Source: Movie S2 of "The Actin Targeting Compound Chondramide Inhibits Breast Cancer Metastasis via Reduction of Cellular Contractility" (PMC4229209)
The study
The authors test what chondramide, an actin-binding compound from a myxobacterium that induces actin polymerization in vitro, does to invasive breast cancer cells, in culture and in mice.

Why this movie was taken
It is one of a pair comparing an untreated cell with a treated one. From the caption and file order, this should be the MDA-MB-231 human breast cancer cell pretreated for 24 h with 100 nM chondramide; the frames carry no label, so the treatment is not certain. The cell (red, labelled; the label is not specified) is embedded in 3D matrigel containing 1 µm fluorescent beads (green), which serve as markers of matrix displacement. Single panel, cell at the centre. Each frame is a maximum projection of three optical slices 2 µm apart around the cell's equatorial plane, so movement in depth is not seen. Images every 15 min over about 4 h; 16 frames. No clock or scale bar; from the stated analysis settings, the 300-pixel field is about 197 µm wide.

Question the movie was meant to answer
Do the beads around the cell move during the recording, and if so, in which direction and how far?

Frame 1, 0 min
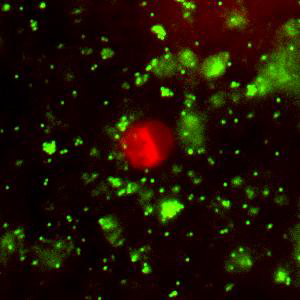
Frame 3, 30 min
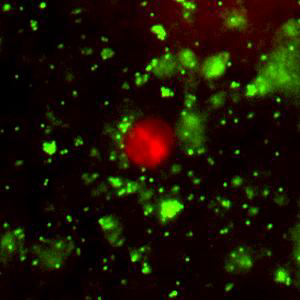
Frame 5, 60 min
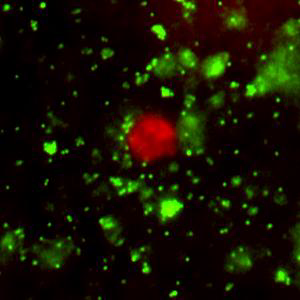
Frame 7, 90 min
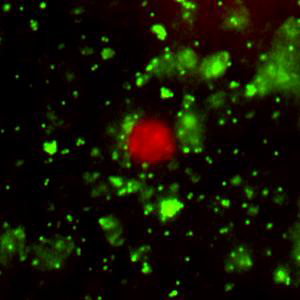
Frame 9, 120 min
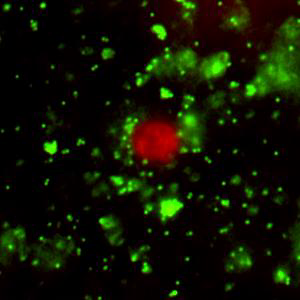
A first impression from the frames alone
The cell may bob up and down in its pocket with a period of roughly 90 min. The notes report each reversal separately; in sequence they look rhythmic. By eye the cell centre is low at about 0, 90-105 and 180-195 min, and high at about 45-60, 135-150 and again by 225 min, with a swing of a few micrometres at the stated scale. The two larger rises (30-45 and 120-135 min) each occur mostly in one 15 min step, while the descents take longer, as in a load-and-slip or relaxation cycle. The bead beneath follows the first rise and the later descent but not the last rise. Inference: periodic Rho/myosin contraction, repeated adhesion slip, or volume cycles could do this. About 2.5 cycles in one cell could also be random wandering.

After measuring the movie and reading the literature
Drug-treated cell shifts back and forth, rhythm unproven
One drug-treated cancer cell really does shift up and down by about 3-5 micrometres inside its gel while nearby beads move in and partly back, but with about 2.5 swings sampled every 15 minutes a rhythm can be neither shown nor ruled out.

First, the limits. A rhythm needs longer, faster tracks in many cells, and a cause needs inhibitors; neither is possible with these files. There is one treated cell and about 2.5 swings. My test would detect a true 90-min cycle in only 12-92% of simulated cases when direction is left free, depending on how much random wandering is added. So the rhythm is neither shown nor excluded.

What is seen is real motion. The cell rises and falls by 3-5 µm, high at 60 and 135 min, low near 0-30, 105 and 195 min. Its top and bottom edges move together (0.88). Distant beads stay within 0.3 px vertically over the whole field, and far red detail does not shift, so drift and the display jump at 195 min do not explain it.

The gel takes part locally. Within 22-40 px of the cell centre, 20 of 25 overlapping patches moved in and then partly back; beyond 90 px, 0 of 341 did. Not all beads reverse: dots on the right move in by about 8 px and stay. The bead just beneath follows the first two rises and the later descent, and the last rise weakly.

Evidence against a 90-min cycle: 4 of 4 beads below are better described by one broad hump (66-87%) than by 90 min (4-33%); horizontal motion shows no such period; random walks match the vertical fit in 4-7% of cases, or 16-17% if direction is free; the untreated cell wanders as far without it (0 of 1). Only 2 of 3 rises are abrupt, and 1 of 2 descents is too.

Evidence for it: short-memory noise rarely matches the vertical fit (p 0.005-0.05), and after removing the broad hump all 4 bead tracks still lean with the cell, 2 of 4 below p = 0.05. That shows mechanical coupling, not periodicity.

My reading (inferred, about 65%) is irregular wandering and reorientation of a rounded cell with changing local pulls; the inner pattern turns in two spurts, one in a rise and one in a descent. Faster oscillation aliased by the sampling cannot be tested.

The paper does not describe this. Fig 6A confirms the treatment. Its velocities are averaged over time, which would largely cancel reversals (inference); this does not overturn its comparison, since the untreated cell has far more net inward motion at 60-90 px. Nearest known: non-migrating cells moving back and forth with 5-11 min matrix contractions, and fluctuating strain around MDA-MB-231. This is one more, under-sampled case.

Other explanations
1. True slow (about 90 min) contraction or load-and-slip cycle, about 15%. For: marginal y spectrum; 2 of 3 rises abrupt; nearest bead follows the cell beyond the slow hump (0.85, p = 0.002) and rises at 105-120 min, before the cell jump at 120-135. Against: x, direction-free test, dominant bead hump, third rise gradual. Coupling shows that cell and gel move together, not that they are periodic.

2. Faster oscillation aliased by 15-min sampling, about 12%. For: non-migrating cells in another matrix show contraction cycles of about 5-11 min (PMC9395190). Against: beads below move smoothly over many frames. Not testable at this frame rate.

3. Shape change, bleb or rolling within the three-slice projection as sole cause, about 6% (likely a contributor). For: turning inner pattern, 44-50 px height. Against: opposite edges move together; beads follow.

4. Stage drift, focus or display artefact, under 2%: excluded by still distant beads and far red detail.

5. Volume cycles: height 44-50 px in projection does not consistently mirror position; untestable without depth.

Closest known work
Nearest: PMC9395190 (opened), cells in 3D cell-derived matrix. Non-migrating cells (n = 6 in its analysis) move back and forth about a central position with periodic matrix contraction of about 5-11 min; nucleus-free cytoplasts reverse about every 36 min. Same: reversing cell and matrix motion without net travel. Differs: cell type, fibrous matrix, shorter and measured periods, no chondramide.

PMC3316584 (opened): MDA-MB-231 in collagen; strain energy fluctuates about ±50% around the mean in one cell, and local strain changes precede direction changes. Same: cell line and fluctuating bead-measured pull. Differs: invasive migrating cell; no period claimed in the passages read.

PMC7380942 (search abstract only): periodic Rho/Rac waves in migrating cells; a lead, untested here.

Left as new: only that one rounded, chondramide-treated cell in Matrigel still shows local reversing bead motion. No new rhythm or mechanism is established.

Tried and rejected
The first far-drift script crashed on a library option, redone in a check. A gradient circle fit locked onto the bright inner band in frames 1-3, so threshold outlines were used. The nearest-peak bead tracker jumped between beads; replaced by patch correlation. Grid-wide correlation of bead y with cell y is weak (median 0.18 within 40 px, slope 0.09), so coupling is local. Near-bead comparison with S1 failed: 2 patches within 60 px. At 60-90 px the same tracker finds 6.1 px net inward in S1 against 0.3 px here, so it detects the published contraction; at 40-60 px the treated cell has 1.1 px net inward. Path lengths include tracking noise (far floor 4.1 px). Random-step size for the power test was assumed, not measured.

